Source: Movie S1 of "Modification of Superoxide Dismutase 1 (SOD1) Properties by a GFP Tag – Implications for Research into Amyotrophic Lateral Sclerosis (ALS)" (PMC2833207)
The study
The authors compare human SOD1, an enzyme whose mutant forms cause some familial ALS, with and without a GFP tag, in biochemical tests and in cultured cells.

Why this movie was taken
It is the example recording of fluorescence recovery after photobleaching (FRAP) for the mutant protein. A cultured spinal motor neuron from a wildtype E13.5 mouse embryo was transduced with lentivirus to express GFP-SOD1 G93A (GFP at the amino-terminus of mutant human SOD1). The single greyscale panel shows GFP fluorescence, so brightness reports the tagged protein. Live confocal imaging, 63x objective, 37°C. By the authors' convention the cell body is kept to the left; the axon is the straight process chosen for bleaching. At least 10 frames were taken before a segment of axon 50 µm long was bleached at 100% laser power, then imaging continued. The caption says time is shown in seconds, but no clock is visible in the first and last frames; frame interval and scale bar are not given.

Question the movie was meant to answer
What happens to the fluorescence in the bleached axon segment over time, and what does this indicate about how the tagged protein moves in the axon?

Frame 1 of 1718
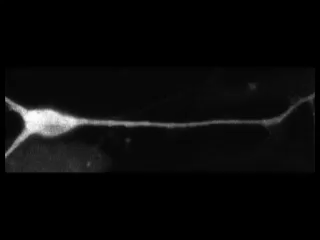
This spinal motor neuron makes mutant human SOD1 in its cell body and must supply it to a long axon, which has little protein synthesis of its own. SOD1 is normally a small, soluble homodimer that detoxifies superoxide, mainly in the cytosol. Radiolabelling in other work places it in slow axonal transport, yet a soluble protein should also diffuse. G93A destabilises the enzyme and promotes misfolding and aggregation, so some of it could be bound or trapped.

Here GFP-SOD1 G93A fills the cell body, two other processes (probably dendrites) and the whole visible axon, as expected for a cytosolic protein. The cell body is brightest, at least partly because it is thicker. A dimmer oval within it is probably the nucleus, where the tagged dimer, roughly 85–90 kDa, would enter slowly. I see no large inclusions, though small oligomers would be invisible.

The axon's signal is continuous, with no dark gap, so this is the unbleached state. Steady brightness cannot reveal movement; bleaching 50 µm will. Diffusion should refill the segment from both ends, transport from the cell body should favour the proximal edge or carry that boundary along the axon, and immobile protein should leave a lasting deficit.

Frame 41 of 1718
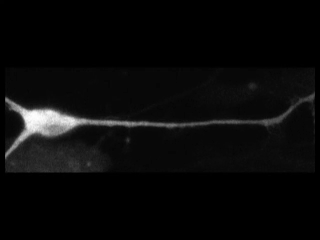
The axon is still at its unbleached steady state: GFP-SOD1 G93A stays continuous from the cell body to the distal bend, with no gap and no progressive dimming beyond frame-to-frame noise. Imaging light is therefore destroying little of the GFP, so a later drop in the axon can be credited to the bleach and a later rise to incoming protein.

Individual molecules are probably exchanging along the axon all the while, but equal arrivals and departures leave the signal flat. I see no bright packets travelling along the axon, which fits a mostly soluble pool, although small or faint carriers would be lost in the cytosolic glow. The axon's gradual dimming away from the cell body also persists; it could reflect a thinner axon as much as less protein per volume.

The dimmer oval in the cell body holds its place and contrast, consistent with a nucleus containing less tagged protein than the cytoplasm.

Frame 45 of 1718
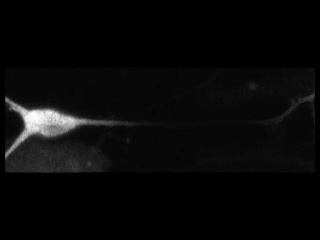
The laser has now destroyed the GFP chromophore on most GFP-SOD1 G93A in the mid-axon. The mutant protein itself is presumably still there, but dark. The axon remains faintly traceable through the segment, so it has not visibly broken; that residual glow could be unbleached GFP or molecules that have already entered. The drop is spread over a few frames, which may be repeated bleaching scans or blending between movie frames.

The bleached segment has no sharp ends. Signal fades gradually from the proximal axon into the dark region and rises gradually toward the distal bend, and the axon on both flanks is dimmer than before. This suggests that bright and bleached molecules were already exchanging during the bleach, as a soluble, mobile pool would, although spread of the laser light could contribute. The cell body stays bright, leaving a large unbleached reservoir on the proximal side, while the distal axon has less to offer. Refilling is not yet evident.

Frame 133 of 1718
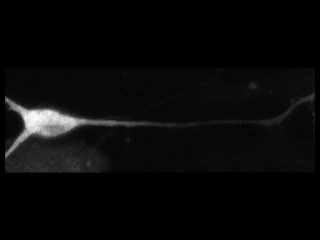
GFP-SOD1 G93A is refilling the bleached axon, so at least a large share of the mutant protein is mobile. The proximal axon brightens first, then signal extends into the segment as a smooth slope that becomes shallower. Meanwhile the stretch before the distal bend also brightens, leaving the dimmest part in between until it too becomes clearly visible.

Spreading from both sides fits diffusion through the axon's cytosol. The stronger proximal supply does not require directed transport: the cell body is a large, bright reservoir, so the concentration gradient is steeper there. A transported population should instead carry a boundary or packets along the axon, and I see neither, though a minor transported fraction could be hidden. Spontaneous recovery of GFP would brighten the segment in place, so it does not readily explain the inward spread.

The cell body shows no obvious loss. The axon is still below its pre-bleach brightness, and it is too early to call that deficit immobile protein.

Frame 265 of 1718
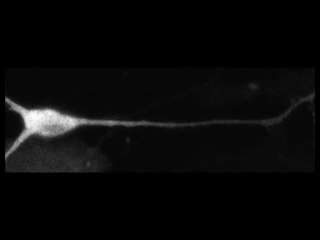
GFP-SOD1 G93A keeps refilling the bleached axon, at a little over half the pace seen just after the bleach. The gain is still large: the dimmest stretch has doubled, from about a fifth to two fifths of its pre-bleach signal. Slowing is what diffusion predicts: as bright molecules mix with bleached ones, the gradient driving net entry shrinks, even though individual molecules probably move as fast as before.

The low point has begun to shift toward the distal bend, so the cell-body side now supplies most of the recovery. Beyond the bend the axon does not brighten and sits slightly below its level just after the bleach, as expected if this limited distal pool has given up bright protein to the depleted segment and received bleached protein in return. The shift alone does not show directed transport, because unequal supplies at the two ends would also move the minimum. No bright packets advance along the axon.

The raw slope toward the bend cannot be read as trapped mutant protein, because the axon already dimmed distally before the bleach and recovery is far from complete.

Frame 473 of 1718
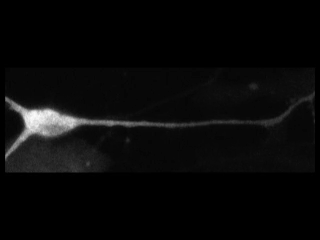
GFP-SOD1 G93A is still entering the bleached axon: the dimmest stretch, now just before the distal bend, has climbed from about 40% to 55% of its pre-bleach signal. The proximal half is near 70%, so recovery is spreading outward from the cell-body side. The rise is gradual, without a step or an advancing packet.

The low point has moved distally by roughly a fifth of the depleted length since early recovery. Slow anterograde flow could carry it that way, but diffusion alone, fed at the levels seen on the two flanks, reproduces most of this shift. The later phase is slow because bleached molecules have spread into the distal axon, so bright protein must come further, largely from the cell body. Weak reversible binding could also slow recovery, as could small oligomers, which were proposed to explain slower diffusion of other SOD1 mutants in cultured cells (PMC3386994). Separating these needs a comparison with wildtype SOD1.

No persistent bright spots emerge, so I see no sign of large trapped aggregates. The cell-body cytoplasm is a few percent dimmer than at frame 265, which would fit bright protein leaving while bleached protein mixes in, although focus or imaging light could contribute.

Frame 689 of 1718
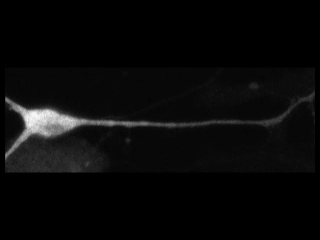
GFP-SOD1 G93A has not yet reached a steady distribution. The stretch before the distal bend gains another tenth of its pre-bleach signal, reaching about 65%, while the proximal half nears 80%. The change is easy to miss between neighbouring frames because it is slow and smooth.

The axon beyond the bend now brightens clearly, after staying flat through the earlier recovery. Bright protein from the cell body has probably crossed the depleted segment and begun to replenish the distal pool. This long route explains why the distal part lags: each new stretch fills only after the one before it. Slow anterograde transport could add to the supply, but the smooth gradient does not require it.

A shallow trough remains before the bend. Since it is still filling, it cannot yet be read as immobile protein. The cell-body cytoplasm dims by about another 2%, while its ratio to the dimmer, probably nuclear, oval stays unchanged, so both fall together. That fits slow exchange of bright for bleached molecules, but a small loss of focus or to imaging light would look similar.

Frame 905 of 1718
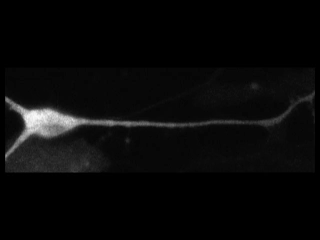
GFP-SOD1 G93A continues a slow refilling that is hard to see by eye. The trough before the distal bend rises from about 65% to 70% of its pre-bleach signal, and the axon beyond the bend gains a similar amount. The proximal half is almost level, so the remaining net flow is mainly into the distal axon.

The proximal axon is approaching the level of its source rather than its own pre-bleach level. The cell-body cytoplasm is now roughly a tenth dimmer than before the bleach, so bright protein entering the axon comes from a somewhat reduced pool. Much of the proximal deficit therefore need not be immobile protein. Mixing with bleached molecules could cause this loss, with imaging light or focus contributing.

The slightly thicker, brighter points along the axon stay in place, so they are probably local widenings filled with soluble protein rather than moving cargo. Stationary aggregates are less likely, since these points do not stand out sharply from the neighbouring axon. The probable nucleus keeps its contrast with the cytoplasm, giving no evidence of net entry of the tagged protein.

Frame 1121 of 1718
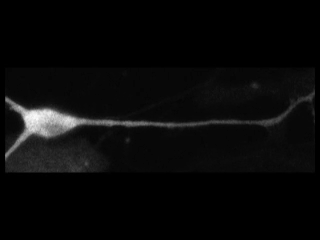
GFP-SOD1 G93A is still creeping into the distal axon. The distal half of the formerly bleached stretch gains about 6% of its pre-bleach signal, the low region before the bend reaches about three quarters, and the axon beyond the bend keeps brightening. The part nearest the cell body has almost levelled off. This sequence fits long-range mixing from a proximal source; a small pool releasing slowly from binding sites could add to it, and the images do not separate the two.

The axon also keeps its calibre and course, with no new beading, break or retraction since the bleach. Severe light damage would probably have shown as swelling or fragmentation, so the recovery most likely reflects movement through an intact axon rather than a change in its shape.

The cell body dims only marginally, and its dimmer, probably nuclear, oval keeps the same contrast. No inclusion appears, so the mutant protein remains largely dispersed at this resolution.

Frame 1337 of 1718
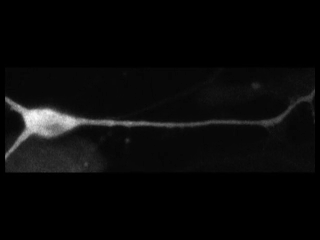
GFP-SOD1 G93A has levelled off in the proximal half of the formerly bleached axon, near 86% of its pre-bleach signal and close to the present relative level of the cell body. The stretch before the distal bend still gains slowly, to about 79%, and the axon beyond it rises too. The front part has thus nearly equilibrated with its source while the far part is still catching up.

This distal filling says most about the freely mobile pool and little about slow transport. In other work, slow component b, the class that carries many soluble cytosolic proteins, moves at 2–10 mm per day (PMC5536153), so net movement across 50 µm would take about 7–36 minutes. Without a clock I cannot tell whether this recording is long enough to reveal it, and a uniform flow through an evenly filled axon would not change brightness anyway.

The raw dimming toward the bend persists and was there before the bleach, so axon taper probably explains much of it. The small extra deficit there is still shrinking, which favours dilution by bleached molecules over a fixed immobile pool, although a small bound fraction could remain.

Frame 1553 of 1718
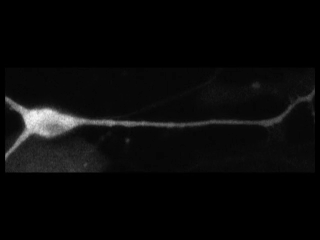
GFP-SOD1 G93A is now close to a plateau through most of the formerly bleached axon. The half nearer the cell body no longer gains, and the stretch before the bend adds only a percent or two. The axon beyond the bend still appears to brighten, probably as bright protein spreads further from the cell body, though that part also shifts slightly in position and perhaps in focus. The evidence for a mostly mobile pool comes from the whole recovery, early from both sides and later progressing distally.

The cell body holds steady over this interval and keeps its dimmer, probably nuclear, oval. That steady contrast shows only that no net shift is visible. The nucleus was not bleached, so balanced import and export of the tagged protein would look the same as no exchange.

A faint fan of material stays attached below the axon at the bend, and its outline is largely stable. It dimmed with the bleach and has since brightened again, so it is probably a thin extension of this neuron sharing the soluble protein. The main axon shaft stays intact, with no swelling or new inclusions.

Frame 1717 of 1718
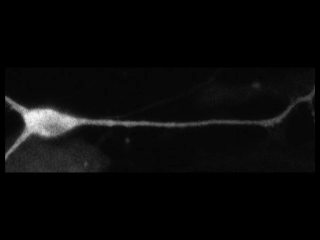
GFP-SOD1 G93A ends the recording close to a plateau: the mid-axon holds near 85% of its pre-bleach signal and the stretch before the bend near 81%, while the axon beyond the bend may still be gaining slightly. The cell-body cytoplasm has itself settled about 12% below its starting level, so most of the apparent deficit in the axon matches its source. The probable nucleus has dimmed with the cytoplasm and keeps its contrast.

Across the whole movie, the bleached stretch first refilled from both flanks, then mainly from the cell body, and the low point shifted toward the bend before fading. No bright packets travelled along the axon. Diffusion between an unbleached cell body and a smaller distal pool accounts for this pattern, so most of the mutant protein is best explained as a soluble cytosolic pool. The misfolding-prone mutation has not locked most of it in place in this axon.

A small bound fraction, mobile oligomers or slow directed transport remain possible. One neuron without wildtype SOD1 cannot show whether G93A alters mobility.

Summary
The neuron fills its cell body, dendrite-like processes and axon with GFP-SOD1 G93A. Because no clock is visible, times are frame numbers.

Up to about frame 41 the axon signal was continuous and steady, as expected when arrivals and departures balance. By frame 46 the bleach had cut the mid-axon to about 5%, leaving the protein presumably present but non-fluorescent. The flanks were also dimmed and the edges graded, suggesting exchange during the bleach, though laser spread could contribute.

By frame 133 bright protein had entered from both sides, more strongly from the cell body, a large reservoir. The dimmest stretch rose from about 20% of its pre-bleach signal then to 40% by frame 265, 55% by 473, 65% by 689 and 79% by 1337, while the low point shifted toward the distal bend. The axon beyond the bend first stayed depleted and began to brighten clearly only after frame 473. Near the end the mid-axon levelled off at about 85%. The cell-body cytoplasm had by then lost about 12%, perhaps through mixing with bleached protein, imaging light or focus. The axon stayed intact, with no inclusion or travelling bright packet.

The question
The bleached segment lost almost all its fluorescence, then refilled smoothly, quickly and from both flanks at first, then slowly and mainly from the cell body. Three quarters of the mid-axon recovery was complete by about frame 436 and nine tenths by about frame 790. This indicates that most GFP-SOD1 G93A in this axon is mobile. Diffusion alone, fed at the levels seen on the two flanks, reproduces most of the recovery and the distal shift of the low point, without needing directed flow.

The movie answers partly. Frames 1–41 give the baseline, 43–49 the bleach, 50–about 1337 a slowing recovery and the rest a near-plateau. The final level is close to that of the dimmed cell body, so little of the deficit need be immobile protein. The exact mobile fraction, diffusion rate in real units and any slow directed transport are not settled, because there is no scale or clock and the correction for imaging loss is uncertain. One mutant neuron also cannot show whether G93A changes mobility.

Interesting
1. An oval in the cell body, probably the nucleus, holds about 60% of the cytoplasmic signal and dims in parallel with it. The tagged dimer may enter slowly or reach only part of the volume, although in other work human SOD1 is found in motor neuron nuclei (PMC11354607). The parallel dimming could mean exchange, or simply focus or imaging loss. I am moderately sure it is the nucleus. Test with a DNA dye, then bleach the nucleus and compare with free GFP.

2. The late recovery moves distally: the low point shifts toward the bend and the axon beyond it brightens last. This fits diffusion from a large cell body into a smaller, depleted distal pool, but weak anterograde transport could contribute. The shift is clear; its cause is less certain. Test by bleaching at different distances from the cell body and repeating without ATP or microtubules.

3. A faint fan attached to the axon at the distal bend dims with the bleach and then brightens again. It could be a thin lamella or a forming branch of this neuron that shares its soluble protein; scattered axon light might add to the change. My confidence is moderate to low. Test with a membrane or actin marker at higher magnification.

